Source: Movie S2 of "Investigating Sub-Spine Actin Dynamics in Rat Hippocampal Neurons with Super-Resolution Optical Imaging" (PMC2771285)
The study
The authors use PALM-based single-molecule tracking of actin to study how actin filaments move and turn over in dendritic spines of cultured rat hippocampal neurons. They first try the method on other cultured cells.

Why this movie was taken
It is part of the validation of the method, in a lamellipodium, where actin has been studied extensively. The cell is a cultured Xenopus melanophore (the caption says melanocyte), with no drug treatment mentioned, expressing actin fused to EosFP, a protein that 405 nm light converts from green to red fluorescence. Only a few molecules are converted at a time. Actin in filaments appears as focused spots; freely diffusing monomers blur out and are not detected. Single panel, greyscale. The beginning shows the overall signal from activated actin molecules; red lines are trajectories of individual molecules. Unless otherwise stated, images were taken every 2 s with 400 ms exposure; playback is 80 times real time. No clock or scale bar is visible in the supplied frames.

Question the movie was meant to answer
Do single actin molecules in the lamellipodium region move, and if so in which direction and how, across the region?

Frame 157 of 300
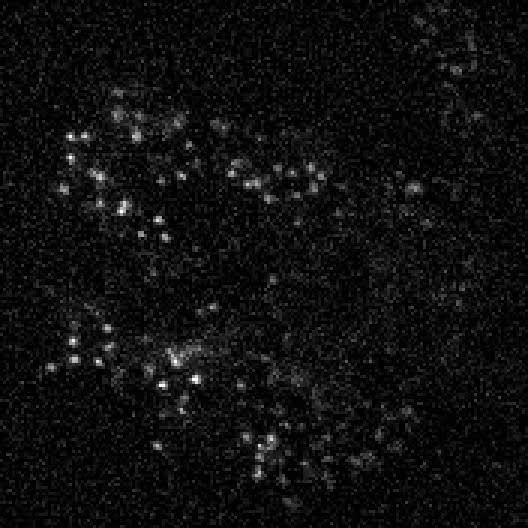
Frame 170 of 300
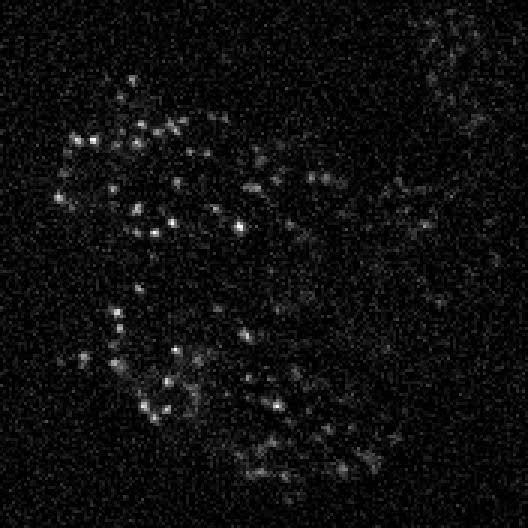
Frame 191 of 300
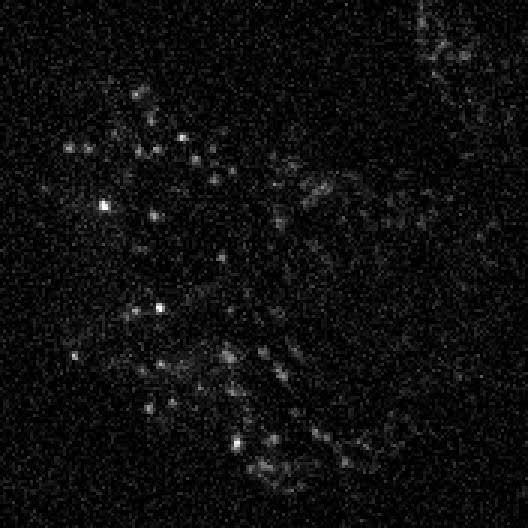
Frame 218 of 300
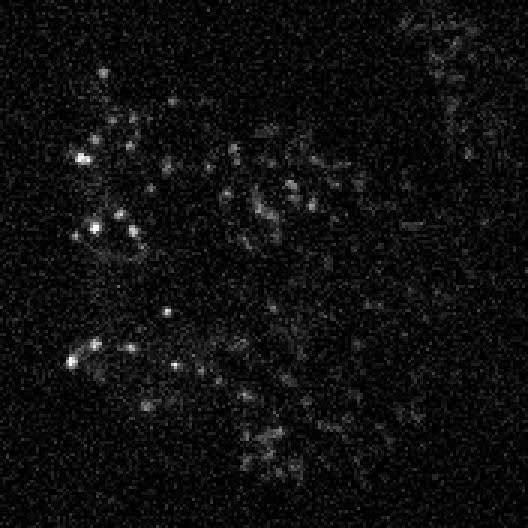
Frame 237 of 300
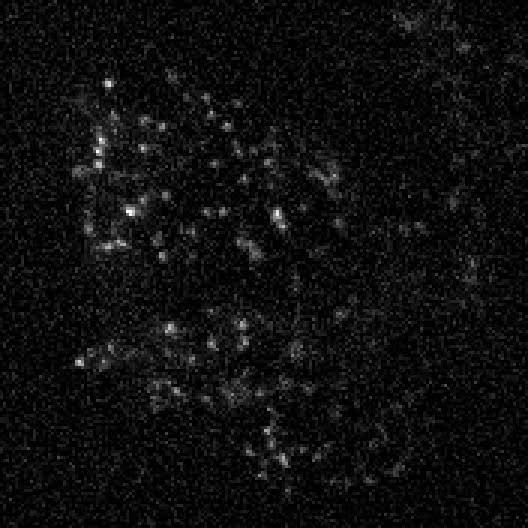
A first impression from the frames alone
Local advances may travel along the margin from lower tip to centre to upper corner. Seen: the outermost sharp subunits move outward at different places in sequence. The lower-front tip reaches farthest out around frames 146-157. The central front refills around 206-218. A faint spot lies beyond the upper front at 231, followed by a bright persistent one at 265-291. The notes treat these as separate local events. Inference: the order is spatially monotonic, so it could be a lateral protrusion wave sweeping the edge over a few minutes while retrograde flow continues underneath. Lateral edge waves are known in other cells. A single pass with three sites could also be coincidence, and sparse labelling makes the edge uncertain.

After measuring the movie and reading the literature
Separate edge advances, not one travelling wave
In one cell, three parts of the front do reach out at about the stated times, but the edge between the first two was pulling back at that time, so the advances look like separate local events rather than one wave running along the margin.

The proposal was that an outward advance travelled along the margin of a Xenopus melanophore, from lower tip through the centre to the upper corner, while actin kept flowing inward. The decisive experiments (a membrane label, height information, repeated passes) cannot be done on this single pass of one cell, and the other movies could not test repetition (0 of 2 opened).

The events themselves are partly real. The lower tip is furthest out around frames 151-175. The centre, with no outer focused actin for five 25-frame bins, refills after frame 200 (54 spot-frames). Isolated molecules lie beyond the upper front at 227-234 and 264-294. But the extremes at tip and corner rest on single molecules, the upper front was assembling throughout, and its tip was far out at the start. The bright upper spot is one molecule riding inward, as are 91% of 246 front tracks.

The wave fails its most direct test. To go from tip to centre it must cross the edge between them. There, two of two bands at y 250-300 hold no outer focused actin after frame 150, the next two retreat (y 310: x 64 to 142), and one is mixed. From the centre to the upper corner there is no continuous advance either. The most protruding point does shift upward (permutation p = 0.037), which speaks for some order, but it hops between lobes. Counting each molecule once removes significance (n = 27, rho -0.31, p = 0.12), as does the order of 15 sector maxima (p = 0.18).

I also checked an opposite trend, found after looking: outer focused actin vanishes later toward the lower tip at fixed cutoffs (rho 0.98). Measured from the moving edge, it holds at 25 px but is lost at 35, 45 and 60 px. It is mostly a notch widening across a fixed line, so I do not claim it as a separate finding. Haze where focused spots vanish allows that part of the edge lifts out of focus.

Best explanation, for this cell: separate local advances around a widening retraction, over continuous retrograde flow. What drives them is untested. The passages read and Figures 1, 4, S1 and S2 report flow and controls, with no edge map. Local lobes, protrusion-retraction cycles and sideways-moving bulges are already known in other cells (PMC3914813). This is ordinary edge behaviour.

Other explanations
(a) Upward lateral protrusion wave (about 5%). For: gross order, p 0.037. Against: path tests, per-molecule order, no consistent lag in edge-velocity correlation.
(b) Downward-travelling arrest of assembly (about 6%). For: at fixed x cutoffs the last outer spot comes later toward the lower tip (rho 0.91-0.98, 11 bands; 45 tracks, 0 of 1000 time permutations as high, though the null is itself skewed, median 0.43). Against: relative to the moving intensity edge the order survives only at 25 px (rho 0.85, p 0.004, 9 bands) and is lost at 35, 45 and 60 px (rho 0.45, 0.36, 0.10; p 0.19, 0.27, 0.77). So it is mostly the widening notch crossing a fixed line. Bulge-apex test f56-166: rho 0.57, p 0.10.
(c) Edge lifting out of focus or ruffling, as a contributor (about 40%; can coexist with the main explanation). For: inward-sliding haze where focused spots are missing; intensity edge at y 250-275 stays near x 51-71 to about f215. Against: no z or membrane data; haze may be diffusing converted actin.
(d) Random conversion explaining all three sites (about 9%). For: single molecules set the tip and corner extremes. Against: 54 spot-frames at the centre after 0 in the five preceding bins.
(e) Drift (<2%). A check gave one implausible -36 px shift; the repeat with consecutive 40-frame blocks gives 3.8 px or less throughout.

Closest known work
Nearest opened: PMC3914813, a model of transient lamellipodia that reviews lateral waves round spreading cells, laterally travelling and splitting bulges, synchronised protrusion-retraction, and XTC and melanoma dynamics. Same: local lobes form and collapse, sometimes moving sideways. Different: no sparse single-molecule actin in a melanophore in the passages read. Left as new: nothing beyond one more cell.
PMC7380942 (opened): Rac1/RhoA oscillations at the front and waves from front to rear; same cycles, but sensors, and not along the margin.
PMC3305346 (abstract only): edge curvature waves in Dictyostelium.
PMC3542403: attempted, not available.

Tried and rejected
Polar edge maps: patchy, no clear upward diagonal. Edge-velocity correlation: no steady lag. Sector order and per-molecule order: not significant. Downward bulge apex f56-166: p 0.10; the full-length result (0 of 500 permutations) mainly reflects the persistent lower tip. Downward loss order: strong at fixed cutoffs, lost at 3 of 4 edge-relative cutoffs, so withdrawn as a separate finding. Individual births show it weakly (rho 0.34, p 0.03, n=42). S1 map: too sparse. No speeds in micrometres, as the movie has no scale. No open primary XTC wave paper found. Not possible here: membrane label, z information, repeated passes.

